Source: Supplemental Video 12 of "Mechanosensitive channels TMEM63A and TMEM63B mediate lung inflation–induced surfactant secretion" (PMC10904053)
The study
The authors ventilate mouse lungs, image calcium in alveolar cells, and test whether two stretch-activated ion channels, TMEM63A and TMEM63B, have a role in how alveolar type 2 (AT2) cells, which make and secrete surfactant, respond to lung inflation.

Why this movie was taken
It is the control, from an Sftpc-CreERT2 mouse with both channel genes intact, for comparison with mice lacking both genes in AT2 cells. A virus put into the airway carries a Cre-dependent calcium sensor, jGCaMP7s (green, brighter when calcium rises), so that it is expressed in AT2 cells. The virus also carries red mCherry, a calcium-insensitive reference, not shown here. The whole lung was removed, placed on a coverslip on an inverted fluorescence microscope, ventilated through the trachea at 1 Hz, then filmed. Single panel; the label reads post-ventilation, played at 10x speed. Frame interval, tidal volume and scale are not given for this movie.

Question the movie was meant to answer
What does the calcium signal in AT2 cells of a control lung do after mechanical ventilation, and is it the same in all cells?

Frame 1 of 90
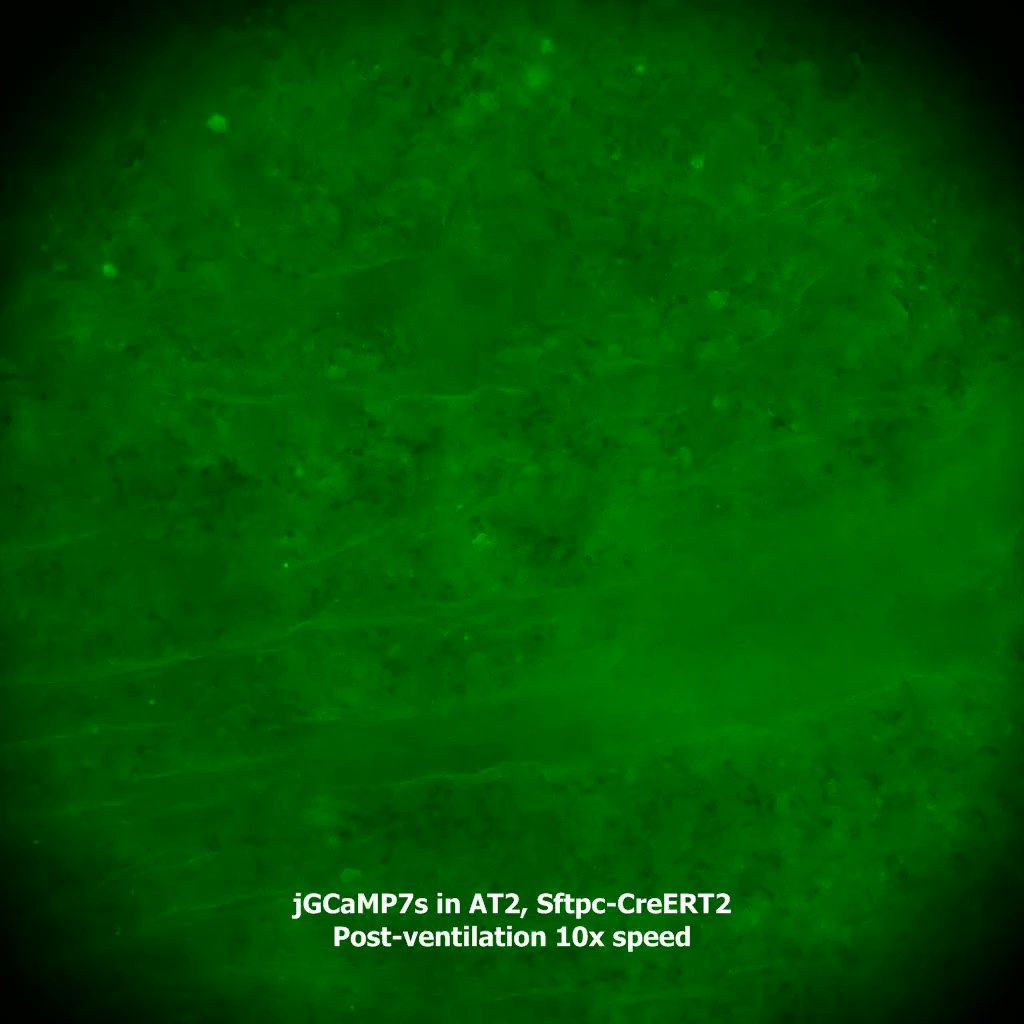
The alveolar wall just beneath the pleura combines thin gas-exchanging AT1 cells, capillaries and scattered cuboidal AT2 cells. AT2 cells store surfactant in lamellar bodies. In live mouse alveoli, a brief hyperinflation sets off transient cytosolic calcium oscillations in AT2 cells, blocked by an inhibitor of store release, and surfactant secretion follows (PMC9529882). TMEM63A and TMEM63B are candidates for converting stretch into such signals, directly by passing cations or indirectly through calcium stores or signals between cells. In this control both genes are intact, and jGCaMP7s reports calcium in the AT2 cells that took up the virus, after 1 Hz ventilation has ended; any activity would therefore occur without ongoing stretch, as an after-effect of ventilation or spontaneously.

At this moment most labelled AT2 cells are probably near resting calcium. Only a few compact, cell-sized bodies stand out, sparsely scattered, above a diffuse glow from tissue autofluorescence and out-of-focus cells. The brightest may have elevated calcium, but they could equally carry more sensor or be autofluorescent macrophages; without mCherry, one frame cannot decide. The long wavy strands are probably elastic and collagen fibres of the pleura, which bear load during inflation, and they place the view at the lung surface. Cells that brighten and then dim against this steady background would reveal genuine calcium signalling.

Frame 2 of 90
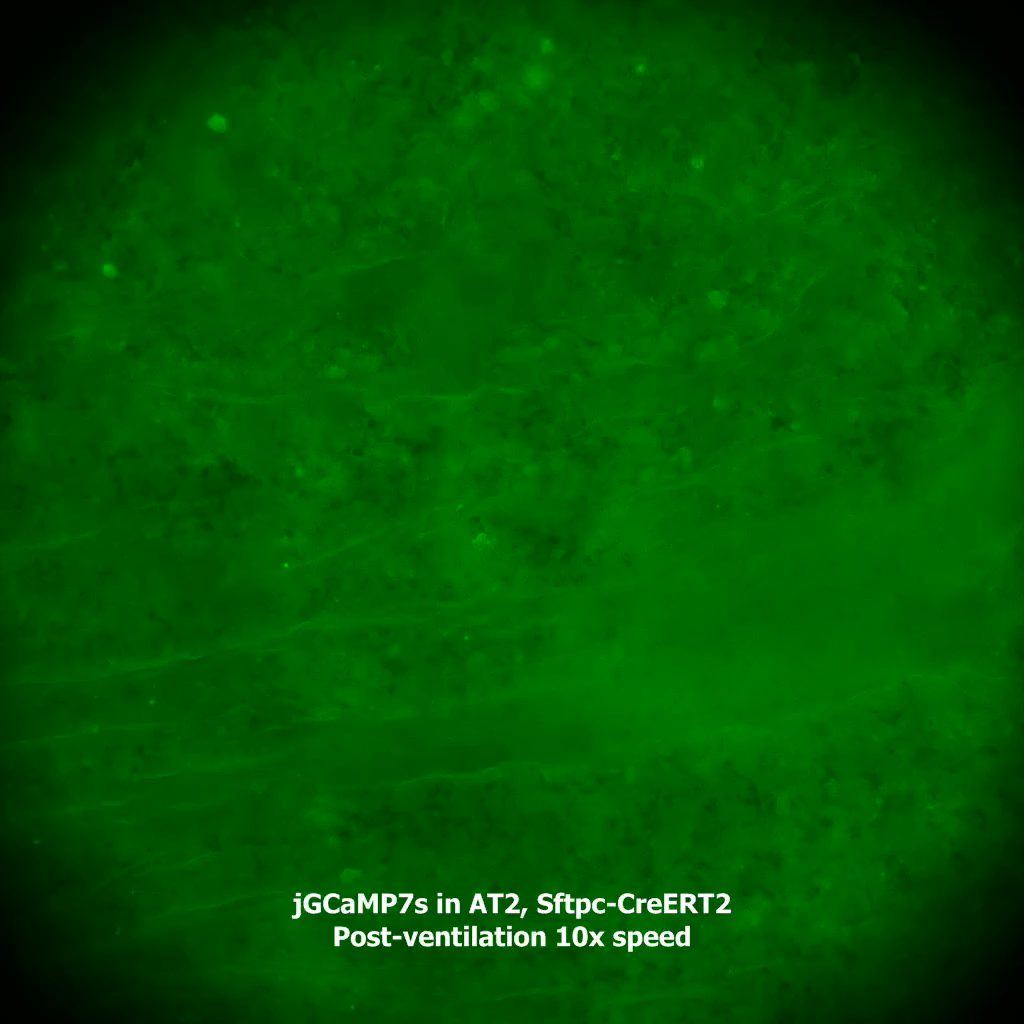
The AT2 cells give no new information over this interval, because the frame appears to repeat the first exposure: every body, fibre and patch of alveolar texture is the same. The unchanged jGCaMP7s signal therefore cannot show that calcium is steady, nor that the lung is mechanically still.

In live mouse alveoli, AT2 calcium oscillates in separate transients after a brief hyperinflation (PMC9529882), and jGCaMP7s decays more slowly than its fast relative jGCaMP7f (PMC10542313). A cell caught high on a transient, a resting cell rich in sensor and an autofluorescent macrophage would all look alike here. The few bright bodies remain undecided, and these two frames serve together as the starting level for judging any later rise or fall.

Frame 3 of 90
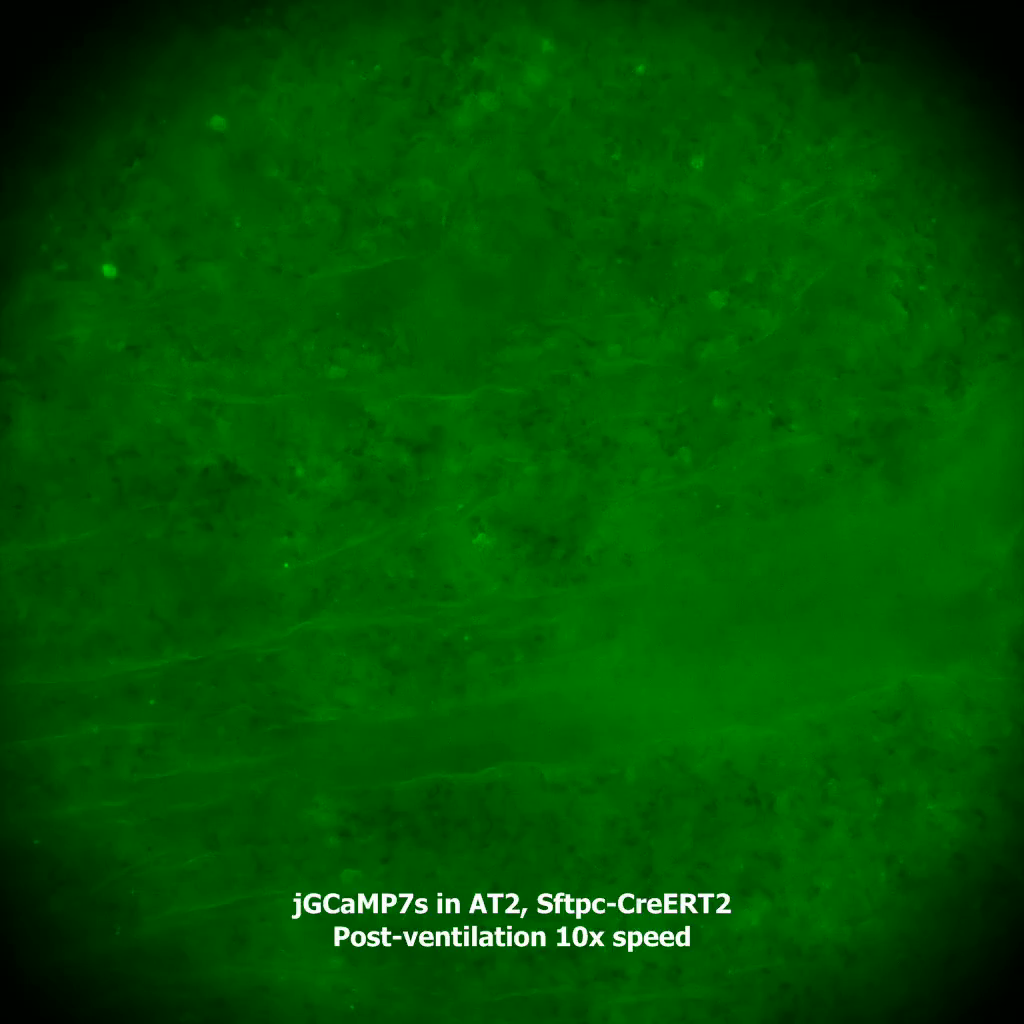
Calcium moves in opposite directions in different AT2 cells. The bright cell near the left edge of the lung field gains about 40% in jGCaMP7s contrast, so its calcium is probably still climbing or near its peak. Meanwhile the rounded cell near the upper edge loses about a third of its contrast, and the bright upper-left cell about a quarter. Two faint bodies, both low in the left half, also appear where nothing stood out before. Pleural fibres keep their place and focus, and bleaching or a focus shift would not raise some cells while lowering others.

These changes mark the bodies as jGCaMP7s-expressing cells rather than steadily autofluorescent macrophages. In the dimming cells, pumps are probably returning calcium to the ER and out of the cell, with the slow sensor trailing behind; in the brightening ones, entry or store release must exceed clearance. The mix of phases suggests that each cell runs its own calcium event. One step cannot show whether these are single or repeated, and the steady bodies remain ambiguous.

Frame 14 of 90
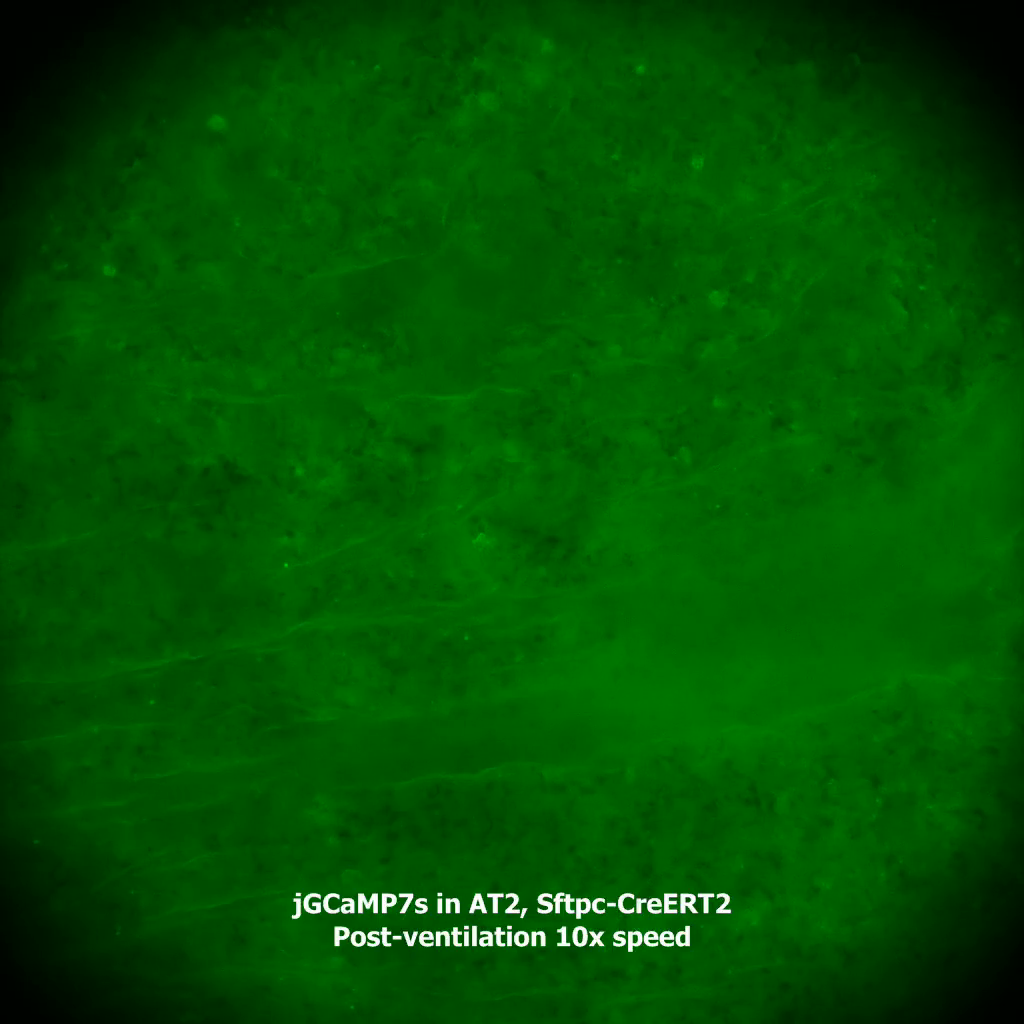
The left-edge AT2 cell passes the peak of its calcium event and enters a long decline. Having just risen, its jGCaMP7s signal stays high for a few frames and then falls in steps to about 40% of its peak contrast by the end, as pumps outpace entry and store release. A steadily autofluorescent macrophage is therefore unlikely here. The upper-left cell also loses contrast, and a faint cell just above the mid-field pleural fibre drops by about half.

Other cells do the opposite. Dim bodies on either side of the mid-field fibre brighten modestly over the second half of the interval and stay visible, and a fainter one does so near the left margin. Small new rises thus overlap with large decays, while the fibres stay sharp and still, which neither bleaching nor defocus explains.

The cells rise and fall at different times, which suggests that each runs its own event rather than following a shared signal. The link to the earlier ventilation is inferred; the steady bodies stay ambiguous.

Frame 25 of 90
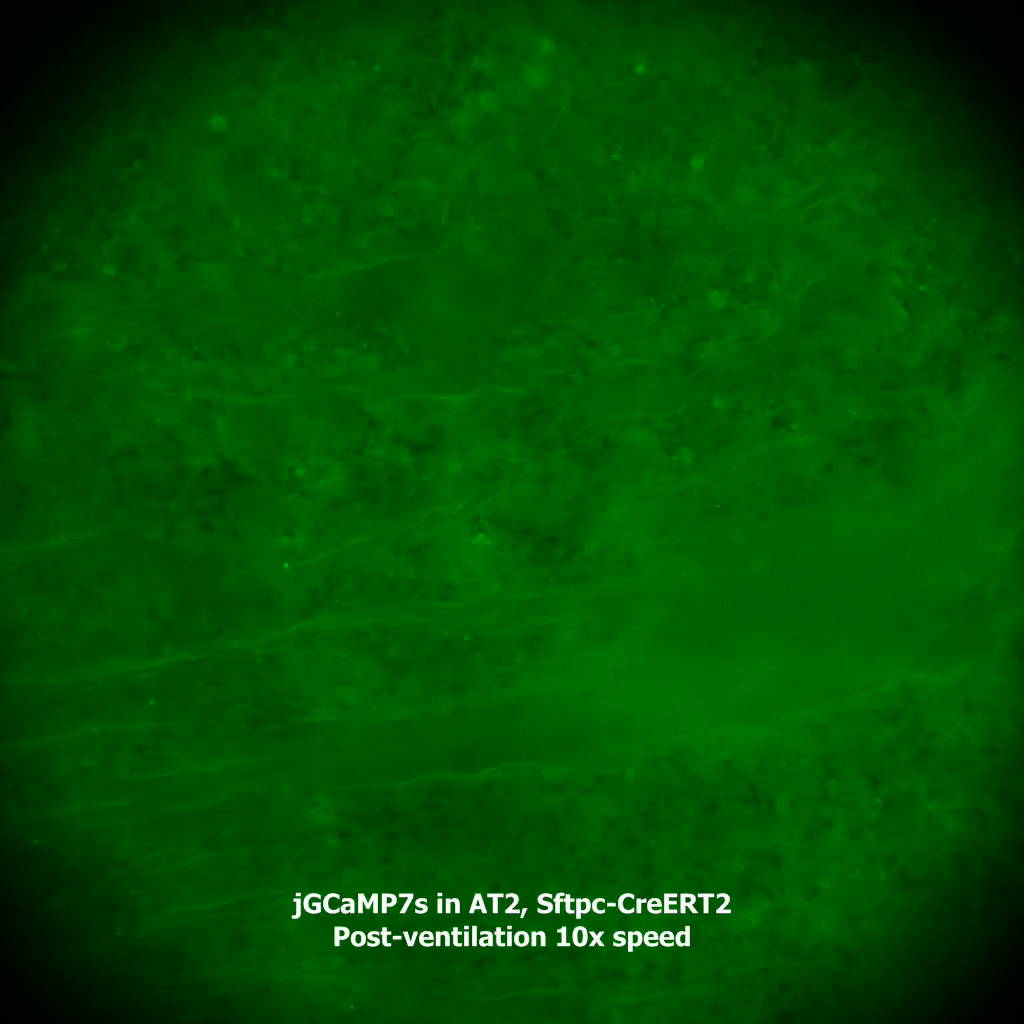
One AT2 cell now fires a calcium transient with no visible stretch. Just above the mid-field pleural fibre, a cell barely visible at the start brightens sharply within a couple of frames, falls to half after about eight more, and ends at about a third of its peak contrast, while the fibres and nearby bodies stay put. A fast rise and slower fall fit a burst of store release or channel entry followed by pump clearance, with slow jGCaMP7s unbinding stretching the tail; the movie cannot tell which source.

At about the same moment the rounded cell near the upper edge recovers a little of the signal it lost at the start and holds it, the first hint of a repeat. Shortly afterwards a small, faint cell just below it brightens and is still visible at the end. Meanwhile the left-edge cell sinks further.

These separate places and courses suggest cell-by-cell activity after ventilation, although unlabelled neighbours could relay unseen signals. Most labelled bodies stay steady.

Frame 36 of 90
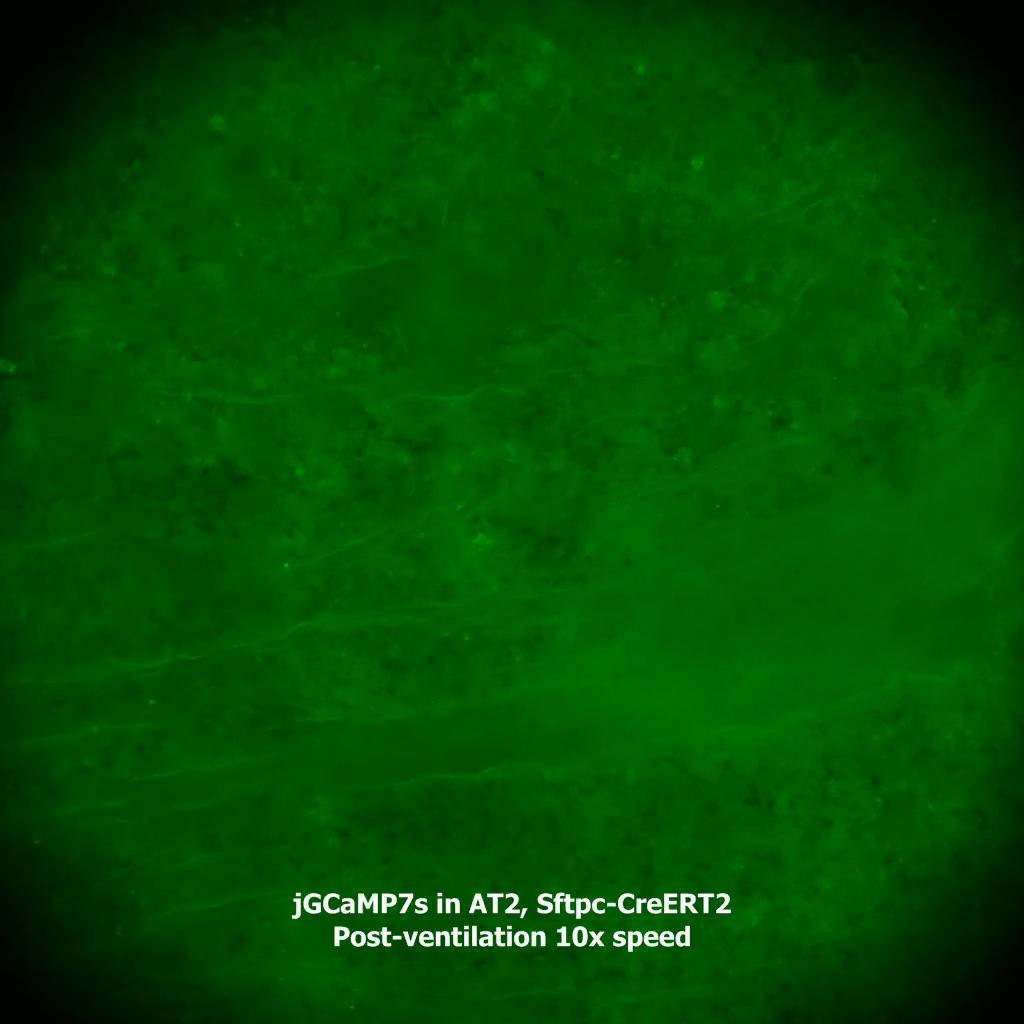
One AT2 cell at the left margin of the lung field starts a strong calcium rise after stretch has stopped. Nearly invisible at the outset, it brightens abruptly within a couple of frames, stays high for several more, falls to about 60% of its peak contrast by the end and still stands out. It is not the left-edge cell whose signal decayed earlier: that one lies well above it and keeps dimming in place. The pleural fibres hold their positions, so the cell was not carried into view by tissue movement.

The rise is larger than the mid-field cell's, but it halves after a similar number of frames, so the events differ more in size than in length. More sensor, or a greater calcium supply, could account for that.

Several dim cells around mid-field also brighten modestly within a few frames of this onset, including the faint one above the fibre that had lost contrast before, which therefore probably rises again. The rounded cell near the upper edge and the small one below it fade. The mid-field rises lie far from the left margin with no travelling front between, so a shared signal is not shown; whether ventilation triggered any of them is still inferred.

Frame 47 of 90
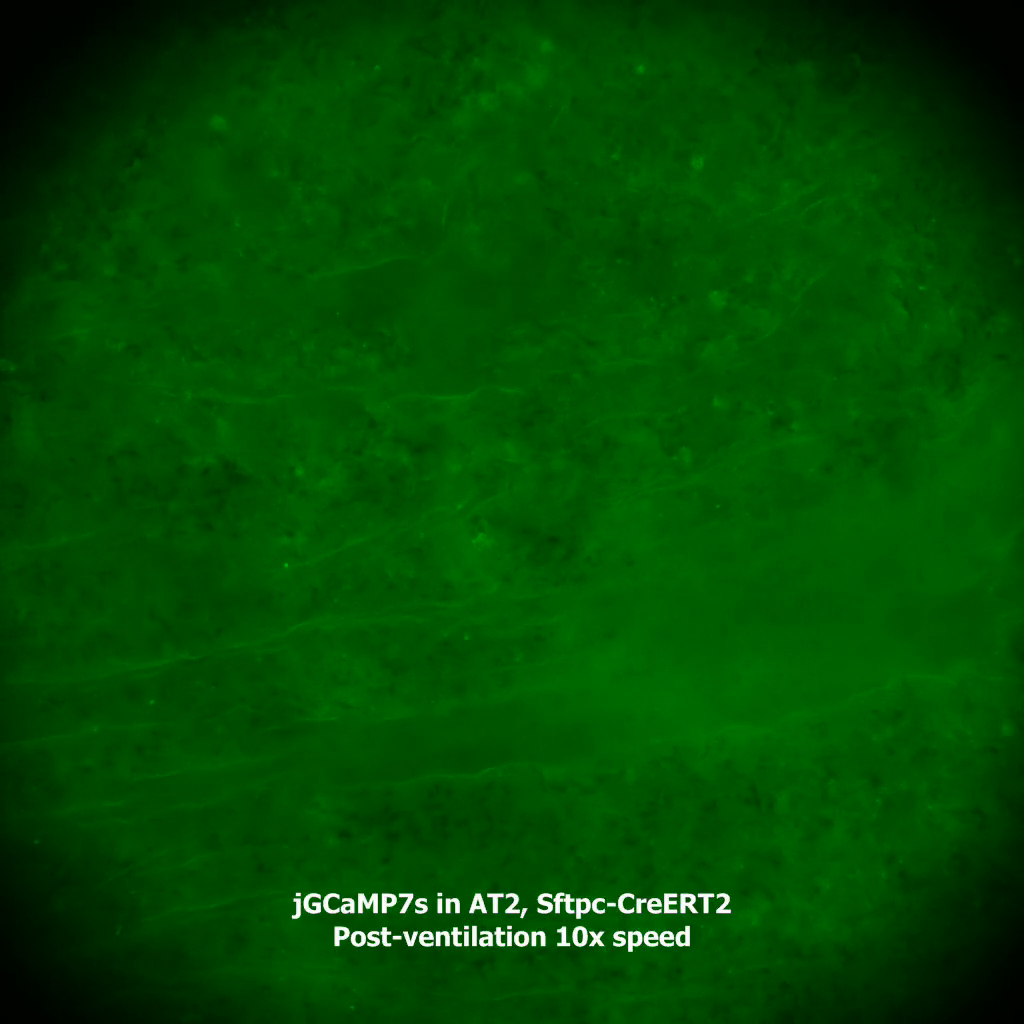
The left-margin AT2 cell ends its calcium rise: its jGCaMP7s signal, still well above its surroundings at the start, halves again and leaves a faint trace by the end. Pumps returning calcium to the ER and out of the cell have probably overtaken entry and store release. The fall argues against a permanent calcium overload from injury and shows a reversible event.

New rises begin elsewhere. Two separate cells low at the right margin brighten within a few frames of each other; one has faded by the end, while the other is still clearly visible despite the dim rim, so both count as transients. Near the upper edge, the compact cell beside the rounded one partly recovers the signal it had lost, and a small neighbour brightens faintly. A dim mid-field cell below the fibre rises modestly for a third time.

The rounded cell itself holds steady, as do many other bodies, and the fibres do not move, so neither bleaching nor defocus explains the selective changes. Activity after stretch is therefore still being renewed, cell by cell; the steady bodies may be resting, unresponsive or not AT2 cells.

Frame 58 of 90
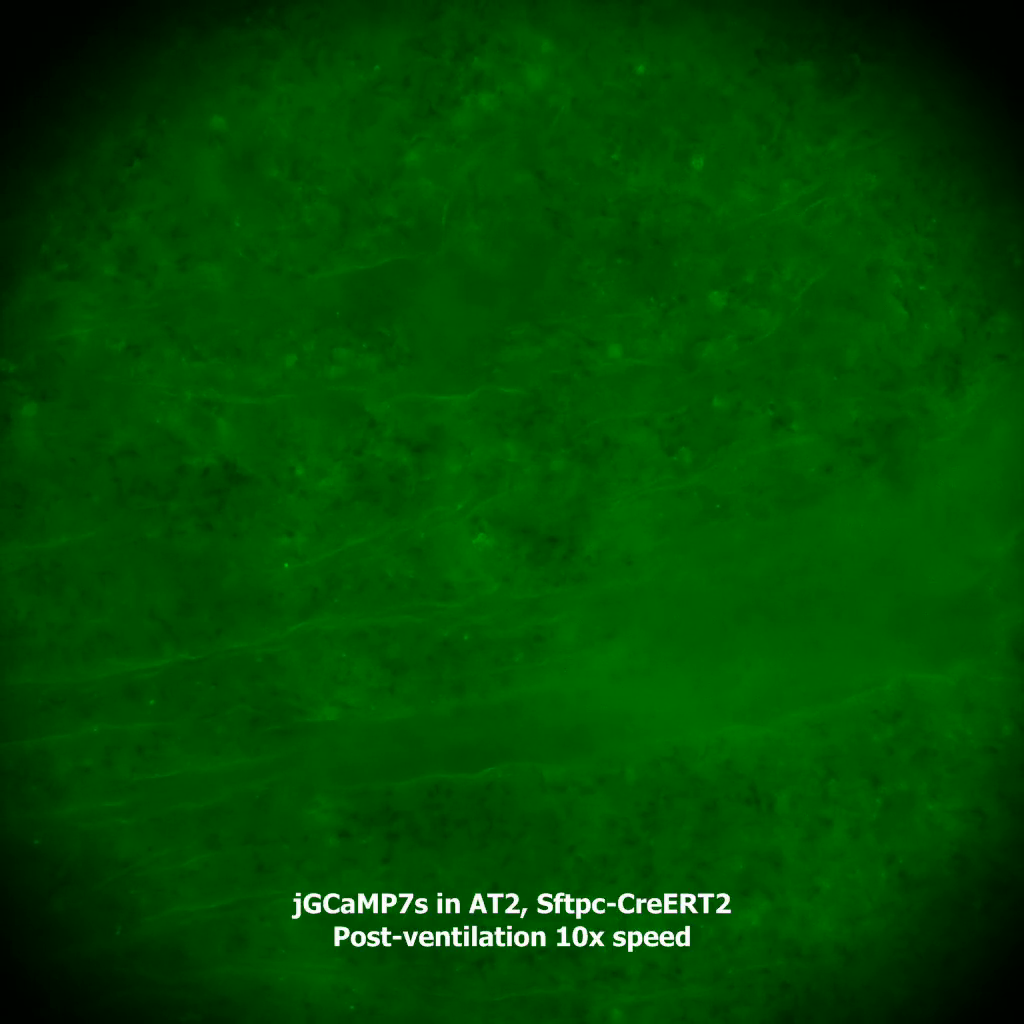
A cluster of AT2 cells fires calcium transients with no visible stretch. First, several modest rises appear at about the same time in separate cells near the upper edge, around mid-field and among the lower pleural fibres. A few frames later, the cell just above the mid-field fibre, one farther toward the upper edge and one near the lower rim brighten abruptly, and all three begin to fade. At the very end two more light up: one to the right of the first along the same level, and another near the left margin, below the earlier margin cell. The fibres stay put, so tissue movement does not explain these rises.

The cell above the fibre is the one that fired before, in exactly the same place, so repeated transients in a single cell are now well supported. Its calcium stores or entry pathway must have recovered in between.

The near-simultaneous onsets raise the possibility of a relay through unlabelled AT1 neighbours or released ATP. However, the recording renews its image only about every third frame, so independent events readily fall into the same step, and these cells lie far apart with no front crossing between them. One low right-margin cell is still fading. Many labelled bodies remain steady.

